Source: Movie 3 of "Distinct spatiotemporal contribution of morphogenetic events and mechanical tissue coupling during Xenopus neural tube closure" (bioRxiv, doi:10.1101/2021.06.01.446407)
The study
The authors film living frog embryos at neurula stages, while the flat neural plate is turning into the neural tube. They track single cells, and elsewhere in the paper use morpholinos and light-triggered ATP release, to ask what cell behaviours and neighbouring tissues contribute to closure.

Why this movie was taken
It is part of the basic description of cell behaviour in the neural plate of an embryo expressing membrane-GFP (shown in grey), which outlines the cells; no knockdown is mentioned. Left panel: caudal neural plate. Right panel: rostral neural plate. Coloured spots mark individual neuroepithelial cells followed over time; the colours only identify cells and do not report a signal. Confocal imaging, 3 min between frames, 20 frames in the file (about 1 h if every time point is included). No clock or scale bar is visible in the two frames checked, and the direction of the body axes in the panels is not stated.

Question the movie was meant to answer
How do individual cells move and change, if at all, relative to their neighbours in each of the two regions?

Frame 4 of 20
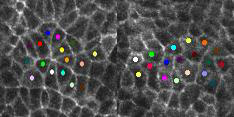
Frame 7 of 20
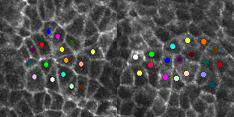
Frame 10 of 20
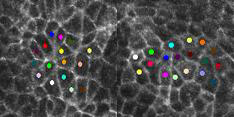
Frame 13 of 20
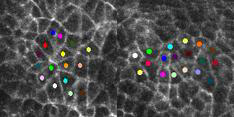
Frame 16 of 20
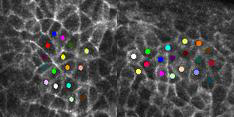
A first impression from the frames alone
The long caudal membrane line may be a slip plane between cell rows as well as a contractile cable. The flank cell starts beside the upper stacked cell, almost level along the lengthening axis. It ends nearly directly behind it. Read from the tracking spots, this displacement is gradual and runs roughly parallel to the line, which is clearly oblique to the narrowing axis by frames 15-18. The notes treated the line as aligned, shrinking transverse junctions. Part of it, however, is the long-lived border between these two cells, which rotates while one row slides past the other. Shear along a shared interface would turn side-by-side cells into stacked ones without that border having to vanish. Cable contraction and row sliding could also act together, with sliding feeding cells into the node. The movement is seen; the mechanism is inferred.

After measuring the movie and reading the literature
Flank cell tucks in by ordinary neighbour exchange
In the lengthening rear neural plate of one frog embryo, one cell moves from beside its neighbour to behind it while keeping their shared border, as in an ordinary neighbour exchange; that one pair shifts slightly along its border, and no sliding of whole rows was detected, although a small slide could have been missed.

The tests for row sliding are weak at this resolution, and the mechanism cannot be tested in this movie; everything below concerns one embryo and one rearrangement.

The first reader noticed that a flank cell in the caudal neural plate starts beside the upper of two stacked cells and ends behind it, and proposed that the long membrane line is a slip plane. The movement is real. The flank cell goes from level with the upper cell to directly posterior of it, turning the pair axis from 173° to 95°. It is the largest turn of 23 close caudal pairs; 0 of 29 rostral pairs exceed 17.5°. The shared border survives in 20 of 20 frames and tilts from about 68° to 39°, as the reader said.

That does not require a slip plane. The transverse junction between the stacked cells shrinks to about nothing by frame 12, and the flank cells close in. The authors call this behaviour polarised neighbour exchange and show these same cells in Fig. 2C. In an idealised exchange the side borders also survive and tilt by about 30°. The newly gained flank contact is only 3-5 px and missing in two frames, so that step is less certain.

Sliding was tested at two scales. Between rows, a jump along the line beyond smooth tissue flow was not significant in 12 of 12 fits, but the local fit allows up to about 11-12 px, so a modest slide remains possible. An injected 10 px slip was recovered as 8.8±3.4. Three other cells along the line follow smooth flow within 0.5 px, and part of the line is new border. Within the one pair, both ends shift about 4 px along the border and the centres 6-8 px. An ideal exchange does not need this, so it is evidence for a small local slide. Vertices moving along cell outlines, as in flies, cell tilt and shape change all remain possible.

One wider idea was dropped. Fifteen of 16 surviving caudal borders turn toward the mediolateral axis, recalling fly interface rotation. But borders computed from cell positions alone do the same in 15 of 16 cases, with a median excess of only 0.3°.

Overall: the observation is confirmed; the persistent rotating border is confirmed; row slip is not detected and not fully excluded; the main event is a known exchange. Vertex tracking with marked membranes and myosin, in several embryos, would decide the rest.

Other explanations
1. Slip plane between whole rows (about 10%). The needed test was run and did not detect it (0 of 12 fits significant), but it is weak: the local fit is slightly positive and allows up to about 11-12 px. For: maroon/red offset. Against: residual confined to 1 pair (3 other cells along the line within 0.5 px of smooth flow); part of the line is new border. The line turning toward the narrowing axis, opposite to a material line (68° to about 75°), is weak evidence, since any border following cell positions does this.
2. One contractile cable for the oblique line of f15-18 (about 10%). For: bright, red|maroon shortens about 25%, red|green shrinks. Against: green|orange grows within it. Myosin not imaged.
3. Smooth affine convergent extension alone. Predicts maroon-red about (-5, +3) px; observed (-1.6, +12.8). Does not fit this pair.
4. Tracking, tilt or projection artefact for the main movement (about 5%). Against: membranes outline both cells, gradual motion, no rostral counterpart. Tilt could still produce several px of the small offset.
5. Local rigid rotation. Fitted tissue rotation is only 4-7°; surviving borders turn in different senses.

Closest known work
PMC6115189 (opened, passages; nearest in tissue): Xenopus neural plate T1s and rosettes from shrinking mediolateral junctions. Same event. Differs: it reports shrinking/growing junctions changing orientation on average 5±4° and none over 20°; red|maroon, a side border, turns 29° over the hour.
PMC6037471 (opened, passages; nearest in mechanism): Drosophila vertices slide along cell peripheries during T1s. Resolved in time there; here only an end shift of about 4 px in 1 pair.
PMC11756375 (opened, passages): Drosophila interfaces rotate toward the contracting orientation. Same direction here, but here geometry alone accounts for it.
PMC5997448 (opened, passages): Drosophila hindgut cell sliding without junction remodelling; here a junction is remodelled.
PMC9010020 (opened, passages): 13,000 tracked Xenopus neural junctions, length against mean orientation and T1 counts; no sliding in the passages returned.
PMC8205493, PMC11658770: search results only.
Left as new: a roughly 4 px shift along one side border in one pair.

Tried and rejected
Active border rotation: rejected as unneeded; an image-free Voronoi control reproduces it. Rostral borders: 15 of 25 toward mediolateral, median -2.0°, not significant. Row slip: not detected, with wide limits. An earlier statement of mine that slips over about 7 px are excluded was too strong: local limits reach about 11-12 px. Rostral pair at 71°: false spot on a membrane, removed. A check rostral pairs: duplicates and lost tracks, replaced. Maroon|teal length (about 9 to 21 px jumps) and frame 1 maroon area are unstable segmentation and unused; frame 20 centroid offset (2.0 px) is lower than frames 16-19 (3.9-5.1) and is kept in the average. Line brightness not used as tension.

